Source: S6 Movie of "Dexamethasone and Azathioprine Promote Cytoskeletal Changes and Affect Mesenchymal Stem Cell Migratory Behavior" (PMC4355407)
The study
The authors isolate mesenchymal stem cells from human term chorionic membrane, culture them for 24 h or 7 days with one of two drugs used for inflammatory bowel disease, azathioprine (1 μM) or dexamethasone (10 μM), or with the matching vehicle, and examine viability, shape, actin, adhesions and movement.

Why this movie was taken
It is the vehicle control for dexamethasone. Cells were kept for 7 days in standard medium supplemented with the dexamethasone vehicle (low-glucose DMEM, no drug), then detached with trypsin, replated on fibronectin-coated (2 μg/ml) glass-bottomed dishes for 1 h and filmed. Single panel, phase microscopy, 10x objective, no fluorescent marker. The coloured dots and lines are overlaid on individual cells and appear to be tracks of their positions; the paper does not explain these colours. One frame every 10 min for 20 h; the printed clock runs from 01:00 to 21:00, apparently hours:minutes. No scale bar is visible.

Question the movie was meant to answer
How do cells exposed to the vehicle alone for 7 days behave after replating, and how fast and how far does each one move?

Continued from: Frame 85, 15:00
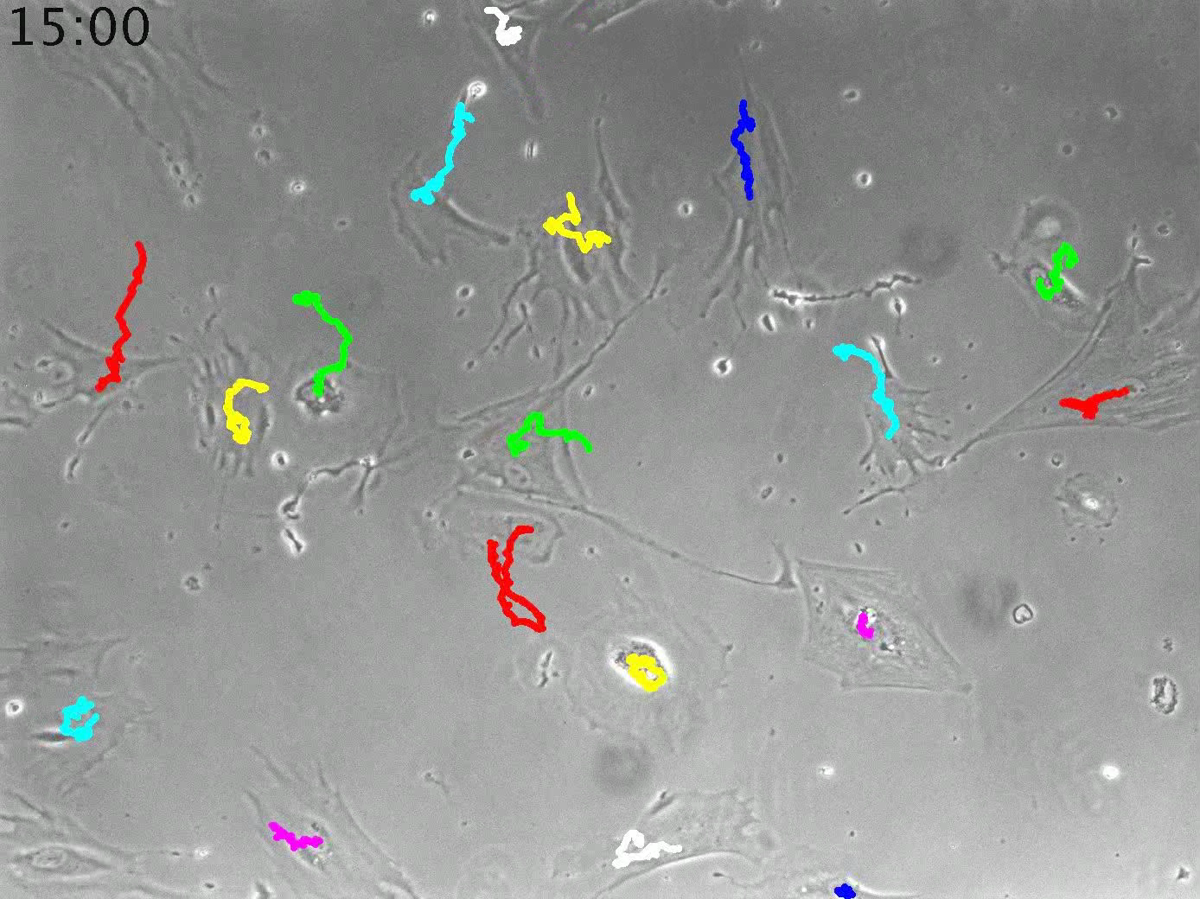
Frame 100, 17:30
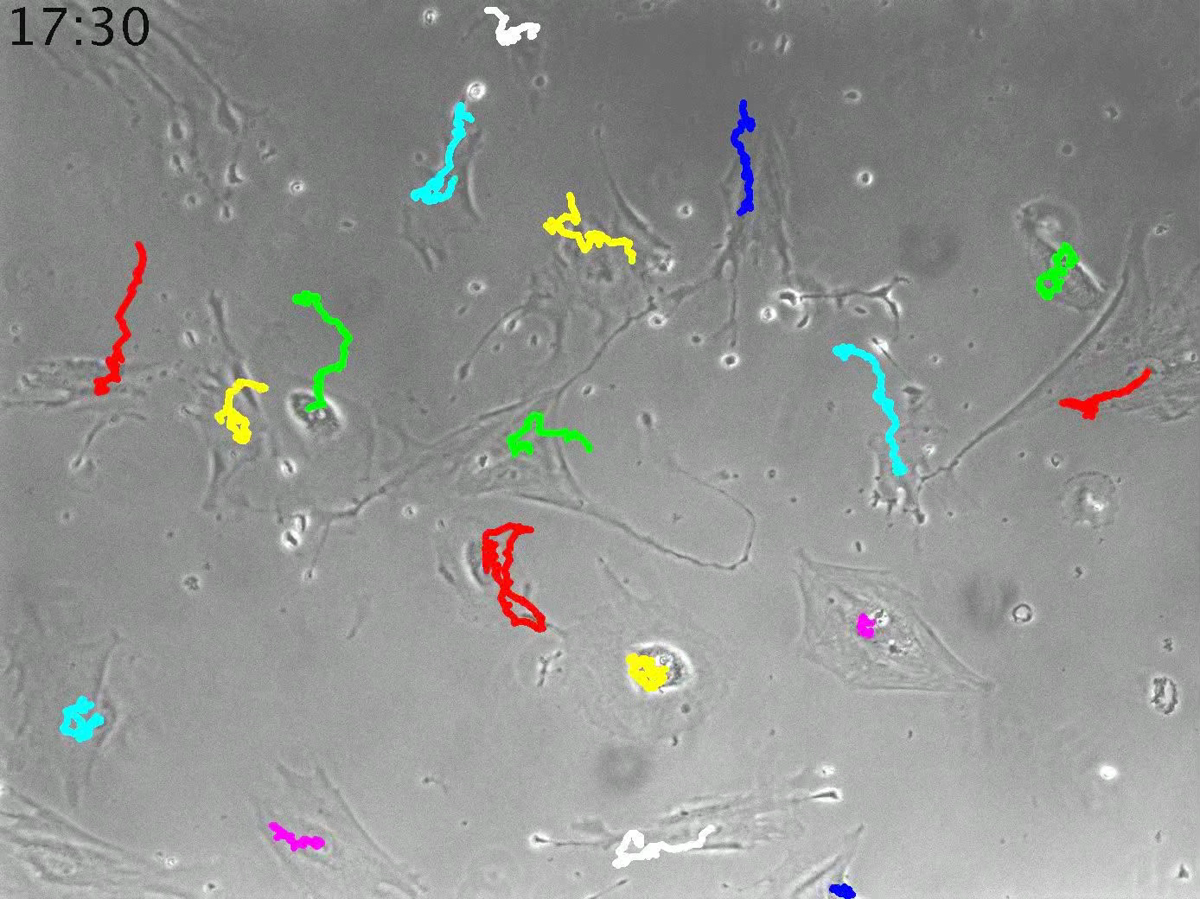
The central cell has rebuilt an arm that had seemed to be failing and redirected another, yet its body stays nearly still. Its beaded lateral arm regrows into a long, branched process over the ground where its end broke off, probably by new actin and microtubule growth from the surviving shaft. The lower arm leaves the square-cornered neighbour's margin, then by 17:00 turns back as a thin, curved thread. That supports contact-induced redirection.

The large angular cell creeps away from its long arm, which thins into a straight strand, so rear adhesions are probably holding under tension. Beside the arm's tip, the branched cell keeps moving and loses most of its spikes. At the lower edge, a broad cell draws out two opposite processes and slides along that axis, so bipolar shape now accompanies movement. The small cell turns back beneath the central cell without crossing it.

The separate strand smooths and forks at one end, weakening my view that it was simply deteriorating.

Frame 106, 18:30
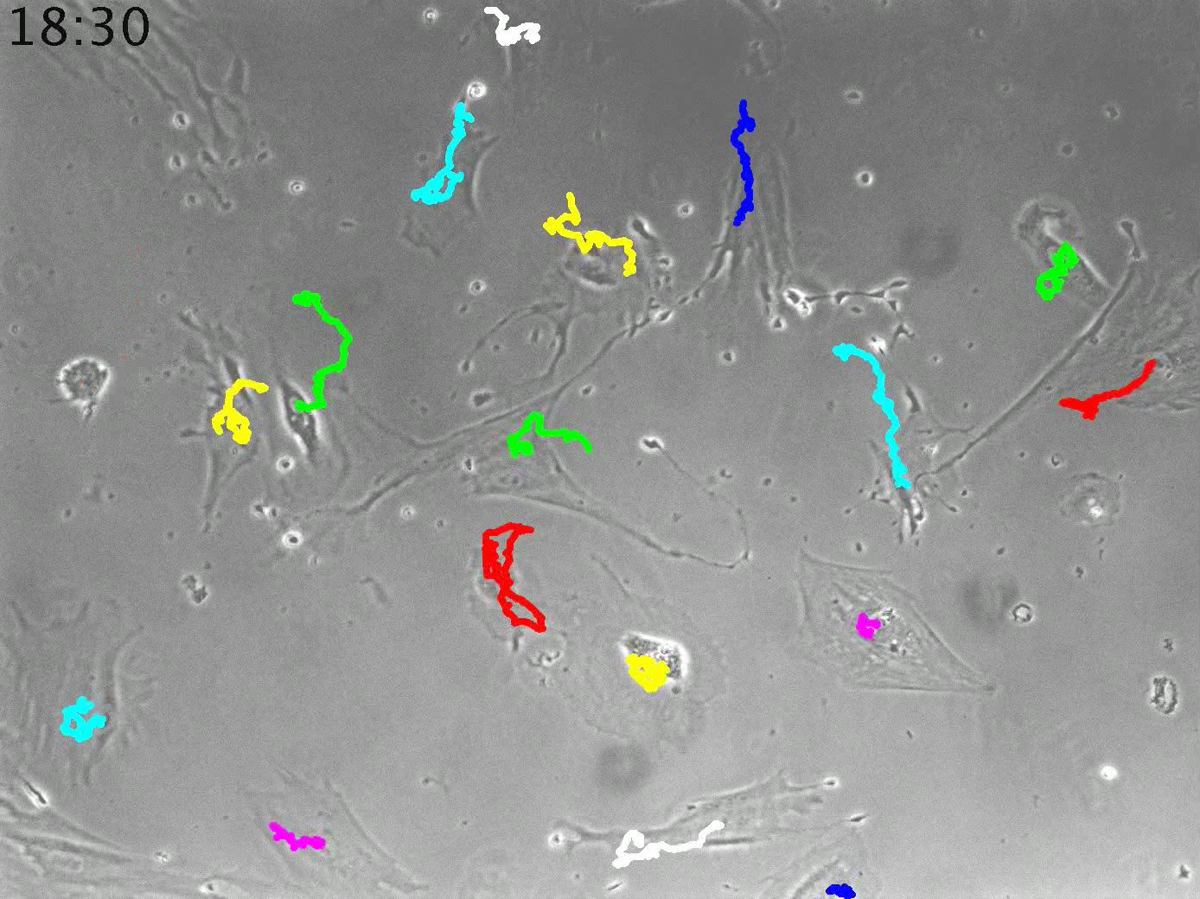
Adherent cells can give up their whole spread shape quickly, as an elongated cell at the field edge beside the cluster now does. Its long processes persist through 18:20, but ten minutes later it is a round, granular body with a ragged rim, and its track has ended. So many adhesions failing together suggests a whole-cell contraction, unlike the tip-by-tip turnover elsewhere. Mitotic rounding, reversible contraction and early death all fit; whether it respreads, divides or blebs should separate them.

Its neighbour in the cluster goes the other way, with its compact body stretching into a narrow spindle by 18:30 while hardly moving. The central cell's redirected thread continues to turn back and ends in a bright knob, so it may be extending or losing its anchorage. The angular cell keeps creeping from its long arm, its upper corner drawn into a knobbed process, and the branched cell near that arm gathers its spread lower spikes into a narrow bundle.

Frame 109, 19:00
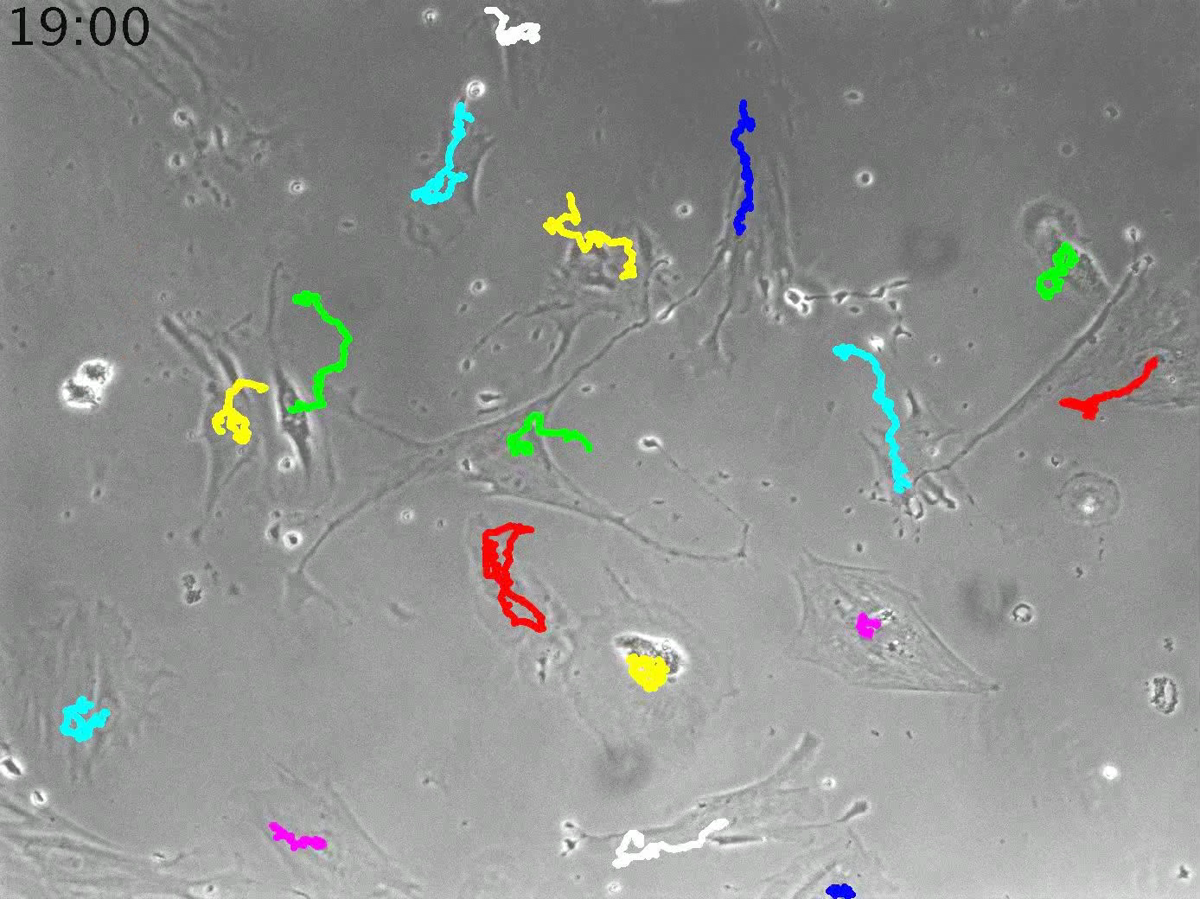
The rounded cell at the field edge is dividing, which settles the question left at 18:30: it was rounding for mitosis, not dying or merely contracting. Its ragged rim smooths and brightens by 18:50, and by 19:00 a deep furrow splits it into two similar, still-round lobes. In animal cells generally, mitotic cells dismantle most adhesions and stiffen their actomyosin cortex, then a contractile ring pinches between the separated chromosomes. That ring is probably acting here, although neither chromosomes nor final separation can be seen. At least one vehicle-treated cell therefore still cycles after 7 days, at the cost of pausing its migration.

Elsewhere process tips keep remodelling. The central cell's lateral arm draws in its trailing end, straightens and sprouts a new fork, while the upper elongated cell extends a forked process. The angular cell's knobbed corner process shortens, leaving a speck, so its adhesion there probably failed. Most bodies barely move.

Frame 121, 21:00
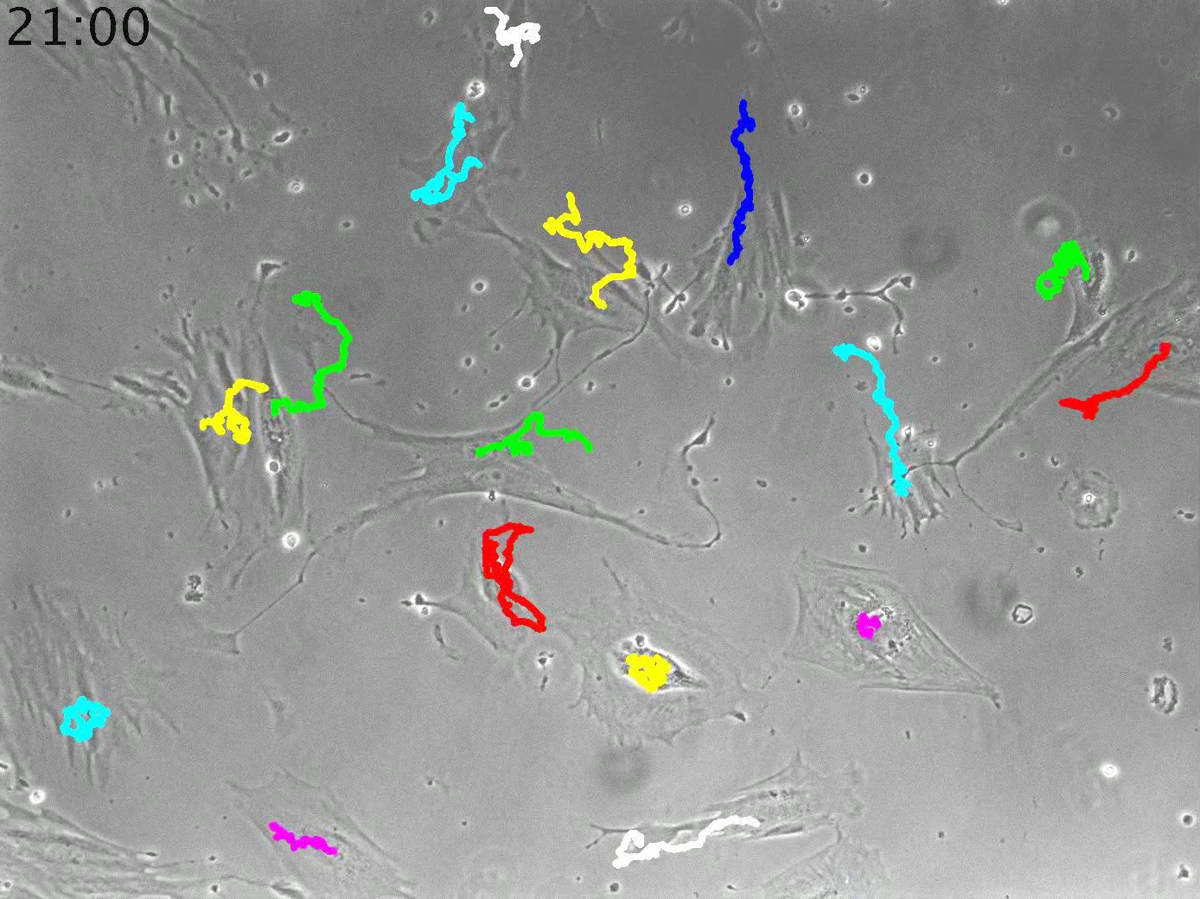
The divided cell completes its return to adhesion: by 19:20 its rounded lobes have given way to flattened, pointed bodies, and by 21:00 two elongated daughters lie end to end, one reaching the cluster's margin. Mitotic cortical tension has probably relaxed, letting integrin adhesions and protrusions re-form within minutes. A thin connection may remain, so abscission is unproven.

The discoid cell's centre draws out into a teardrop but stays thick, while its lamella becomes toothed and angular after 20:40; it may be starting to break symmetry, still without flattening. The central cell thickens and branches the end of its redirected thread, favouring extension over lost anchorage. It also lengthens the opposite arm and, after a long pause, carries its body that way by about a third of a large spread cell's diameter. The lower broad cell draws in its rear and widens its front lamella, a clearer front–rear polarity. The separate strand extends its fork, further evidence that it keeps a working cytoskeleton.

After 20 h, these vehicle-treated cells remain protrusive and one has divided, but their looping or short tracks show that active edges often yield little net travel.

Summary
These chorionic stromal cells rebuild integrin adhesions on fibronectin, break symmetry and then pull on their new contacts. Probably actin assembly extends their edges, while myosin tension moves the body only when front adhesions hold and rear ones release.

At 01:00 most cells are discoid or spiky. By 04:30 many are angular or multipolar, though the discoid cell barely changes. From 04:30 to 07:40 process tips fan, collapse and regrow while bodies hardly advance; clearer displacement develops from about 07:20. Between 10:10 and 15:00 some cells slide along an axis, reverse or leave membrane behind. The central cell loses part of an arm's end from about 13:50, then rebuilds the arm by 17:30. One cell rounds at 18:30 and furrows by 19:00, and its flattened daughters lie end to end by 21:00. Protrusion thus continues throughout, but coordinated traction is intermittent.

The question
The movie answers this partly. Vehicle-treated cells re-adhere, elongate and stay protrusive for 20 h, but their movement differs greatly. The upper elongated cell and the branched cell near the angular one travel fairly directly, each ending roughly one large spread-cell diameter from its start (01:00, 15:00, 21:00). The central and large angular cells creep about three quarters of that distance. The small cell below the central one covers a longer path, more than two diameters, but loops back and ends about a fifth of a diameter from its origin. The discoid and square-cornered cells show almost no net travel. Speed is episodic: the spindle cell beside the cluster nearly doubles its pace at about 11:50–12:30. Without a visible scale bar, I cannot give micrometres or absolute speeds; some tracks start late or end early. One control movie cannot show a drug effect, and the study's untreated control movie also mixes nearly stationary cells with long tracks.

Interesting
1. The strand near the branched cell is a small separate body already present at 01:00 with its own lamella. It recoils at 09:30–09:50, extends into a two-ended strand by 11:20, forks by 17:30 and still grows at 21:00. It could be a cell fragment left from replating, or a very small cell, with a working cytoskeleton; elsewhere, cells without nuclei can migrate on flat surfaces [PMC7500557]. I am fairly sure it is separate, less sure it lacks a nucleus. Live nuclear, membrane and actin labels would test this.

2. Processes reaching neighbours often turn or spread along their margins: the small cell by 14:40, and the central cell's lower arm between 15:00 and 17:30. This suggests contact inhibition or guidance, with moderate confidence, because phase contrast can miss thin overlap. Two-colour membrane imaging, and comparing turning at contacts with turning of isolated arms, would test it.

3. The discoid and square-cornered cells stay broad and nearly stationary while another cell divides. They might be a senescent or strongly adherent subset; in bone marrow stromal cells, enlarged, flattened shape and slow proliferation accompany senescence [PMC12133572], but this is only a guess from few cells. Track them, then stain for senescence-associated β-galactosidase and paxillin, with EdU incorporation to test cycling.

